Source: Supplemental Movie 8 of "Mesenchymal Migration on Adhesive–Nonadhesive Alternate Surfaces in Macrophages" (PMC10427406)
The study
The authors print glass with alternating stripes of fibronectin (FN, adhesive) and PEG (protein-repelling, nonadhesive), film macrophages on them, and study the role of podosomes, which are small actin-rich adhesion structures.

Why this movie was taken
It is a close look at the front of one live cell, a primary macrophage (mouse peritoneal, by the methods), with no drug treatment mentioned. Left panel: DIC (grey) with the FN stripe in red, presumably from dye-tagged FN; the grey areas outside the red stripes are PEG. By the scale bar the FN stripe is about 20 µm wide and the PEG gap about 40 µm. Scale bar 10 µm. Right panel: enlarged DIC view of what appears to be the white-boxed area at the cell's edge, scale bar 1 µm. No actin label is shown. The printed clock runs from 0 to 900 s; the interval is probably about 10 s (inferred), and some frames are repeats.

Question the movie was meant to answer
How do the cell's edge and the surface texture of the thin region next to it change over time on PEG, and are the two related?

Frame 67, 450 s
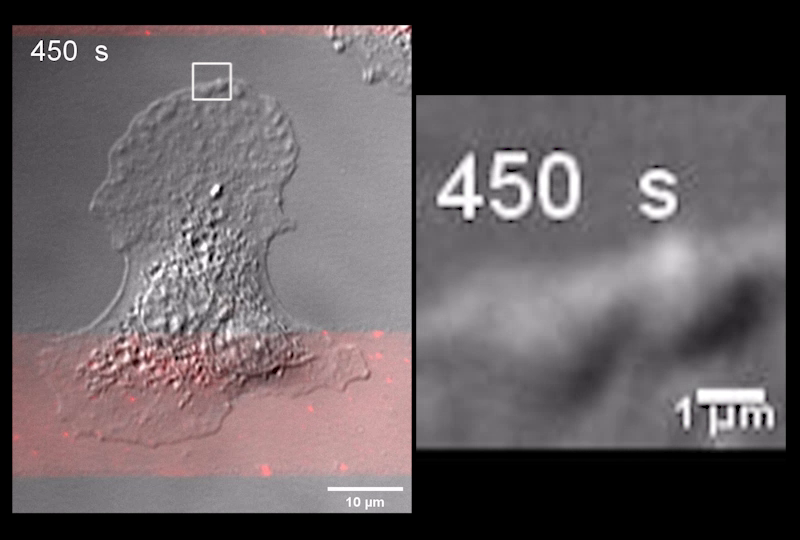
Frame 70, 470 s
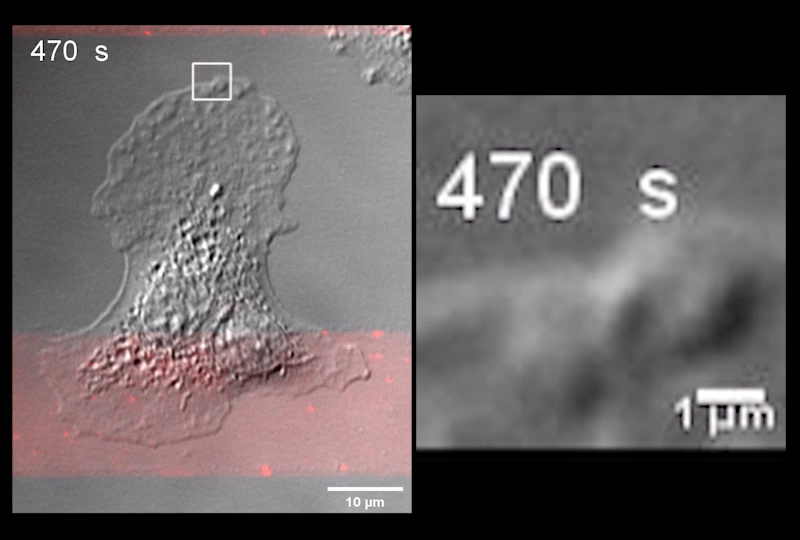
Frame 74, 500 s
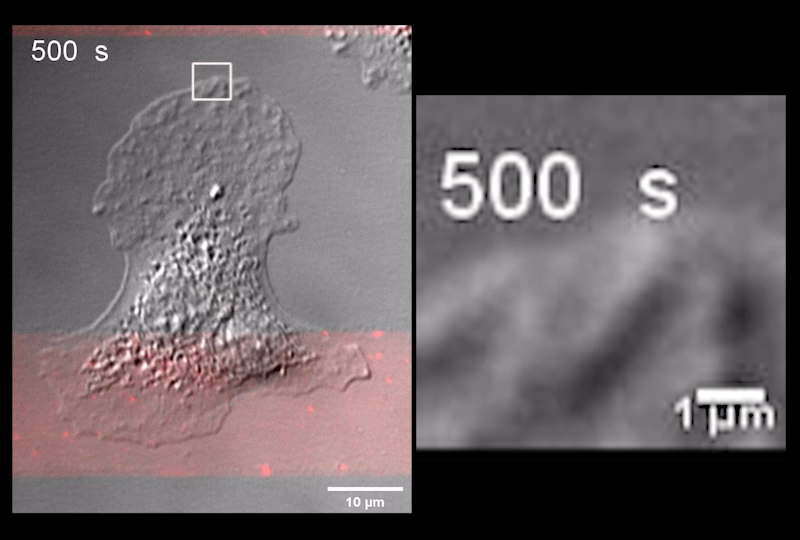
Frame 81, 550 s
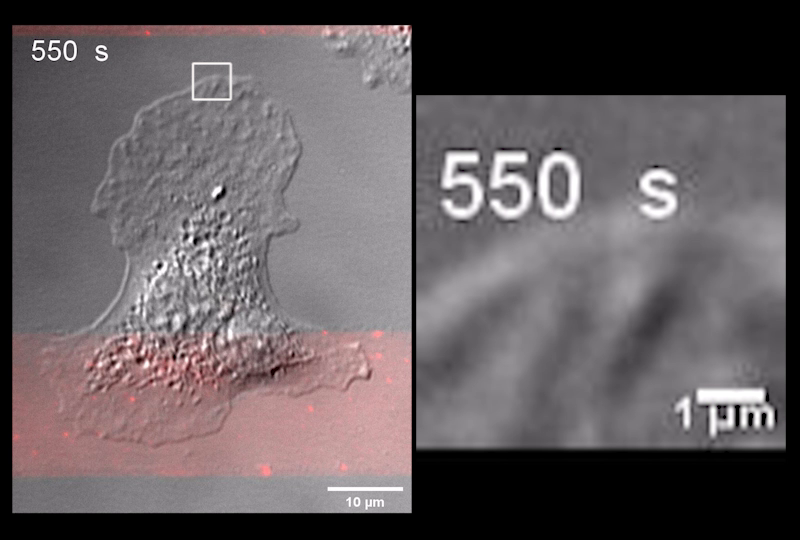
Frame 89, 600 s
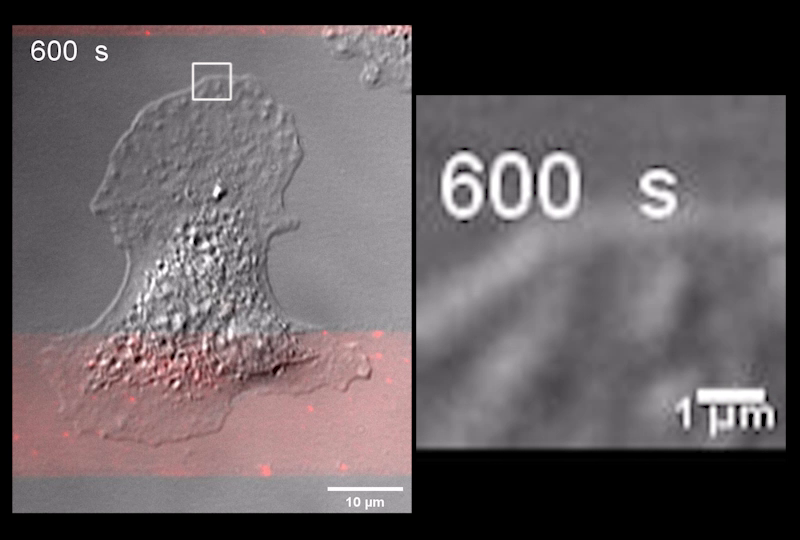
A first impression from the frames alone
A raised knot on the rim may be left behind as the edge passes and become the ridge or bump behind the front. Seen: the knot brightens at 430 s and is compact and outermost at 450 s. By 470-480 s it is an oblique streak with a low, faint margin beyond it. A bright crest then stays in nearly the same place at 500, 530 and 550 s, and the roundish bump of 570-590 s sits close to that crest. The notes treated these as separate knots, ridges and bumps. Inference: at least some texture may begin at the rim and be stranded as new membrane forms ahead, giving one lineage lasting about 2-2.5 min. Texture and advance would then be linked by inheritance, without one having to cause the other. Continuity is weakest at 450-480 s and 550-580 s.

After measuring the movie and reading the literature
Bump at cell edge left behind as edge advances
In one event in one macrophage on a non-sticky surface, a raised bump near the cell edge stayed at the same depth while the edge stepped about half a micrometre past it, then drifted inward and faded; the bump seen later came from a second ridge beside it, not from the first bump.

First, what could not be tested. The movie has no actin, membrane or adhesion label, so whether the bumps are podosomes, and whether anything is caused by anything, is open. The claim rests on one event in one cell; the two other movies opened are too slow to repeat it.

The first reader saw a rim knot at 430-450 s turn into a streak, a ridge and a rounded bump at 590 s, and proposed one structure born at the edge and left behind. At full rate the pictures are as described. The single lineage is not supported. DIC shows slopes, so a bright patch can seem to pass between neighbouring raised objects. After integrating along the shear axis, two crests coexist: 47 of 48 settings at 440 s and 48 of 48 in frames from 450 to 490 s. In a matched simulation one bump never gave a consistent false pair (0 of 20 trials), and two bumps were found in 20 of 20. Crest A is the rim knot, which fades by about 570 s. Crest B, 1.4-1.5 µm to its left, is the streak and the later bump. A and B may still be branches of one fold, since an arch joins them around 480-520 s.

The idea of being left behind partly survives. From 430 to 480 s the rim advances 0.2-0.8 µm in three fixed columns while A keeps its depth, though it slides sideways by about 0.3 µm. After that the rim stops and A drifts inward by itself. Stage drift is at most about 0.05 µm.

How common is it? In the rest of this front, bumps ending 1-3 µm inland were first seen within 0.5 µm of the rim in 5 of 48 tracks and within 1 µm in 17 of 48. Births right at the rim are not enriched; births 0.5-1.5 µm behind it are. So most texture does not trace to the rim on this measure.

The paper already shows this event: Fig. 3H marks 'Podosome 2' at 450 s with the edge ahead at 500 s, and Fig. S5E puts the fastest advance about 20 s after a podosome appears. It does not follow the bump's fate. The nearest known result is in fibroblasts, where the front advances through new adhesions that stay nearly still (PMC2535565); in myeloid cells new podosomes form at the front while rear ones disassemble (PMC3037472).

Verdict: an ordinary podosome-like bump passed by the edge, with two neighbours read as one. Actin imaging at 10 s or faster would decide.

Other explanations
(1) One crest passing from knot to ridge to the 570-590 s bump, as first proposed: about 0.08. For: raw bright patches lie close together and an arch joins A and B in some relief maps at 480-520 s. Against: coexisting separate crests in 48 of 48 settings from 450 s, and 0 of 20 one-bump controls mimic this. B could still be a branch of the same fold.
(2) Small rim ruffle plus a separate fold, neither a podosome: about 0.27. For: elongated oblique shapes, no label. Against: the paper's fixed DIC/actin match. Not excluded.
(3) Focus, shear or drift artefact: about 0.05. Against: drift at most 0.05 µm and controls. The true shear angle and height scale are unknown.

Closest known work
Nearest: PMC2535565 (opened, passages): in fibroblasts, phase-dense material gathers at a new adhesion under the lamellipodium with ruffling, and the lamellum boundary then advances through it while adhesions stay nearly still. Same order of events; differs in cell, adhesion type and having labels.
PMC10427406 (source, opened): same event, plotted as podosome then protrusion; no fate.
PMC3037472 (opened, passages): in dendritic cells, macrophages and osteoclasts new podosomes form at the front of the cluster as the edge protrudes while rear ones disassemble. Same spatial logic; no single rim bump traced.
PMC1885947 (opened, passages): podosomes stabilise the dendritic cell edge; no rim-to-inland tracking.
PMC5765046 (abstract opening only): rosette fission.
Left as new: only the fate of one bump on PEG, without a label.

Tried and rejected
Whole-front count of a check used a mask about 1 µm outside the rim; discarded for a check (8.5 px offset). A check, all settings: within 0.5 µm of the rim 6, 10, 21% (lower threshold; n=77, 48, 24) and 10, 17, 25% (higher; n=20, 12, 8); within 1 µm 29, 35, 50% and 40, 42, 50%. Births within 0.5 µm of the rim are not clearly enriched (11-26% against 22% of area); at 0.5-1.5 µm they are (42-49% and 75-80% against 24%). Planted rim-born bumps: 17 of 25 recovered, 15 of them traced to within 1 µm, in one polarity; 2 of 25 in the opposite polarity, so the method sees raised bumps only if that polarity is the raised one (assumed). The white-box area is excluded, so this count does not contain the tracked event.
My earlier statement that A's depth grew to 1.6 µm by 530 s because the rim advanced was too strong: in fixed columns the advance is over by about 480-490 s.
First synthetic control used noise too strong for its signal and gave many spurious crests; a rerun returned nothing; the matched one is a check. Drift from the red FN image is void (still overlay); two other strips in checks contain printed bars or likely fixed pixels and are not used. Events at 150 and 750 s were viewed, not tracked; the text mask spoils part of those maps.

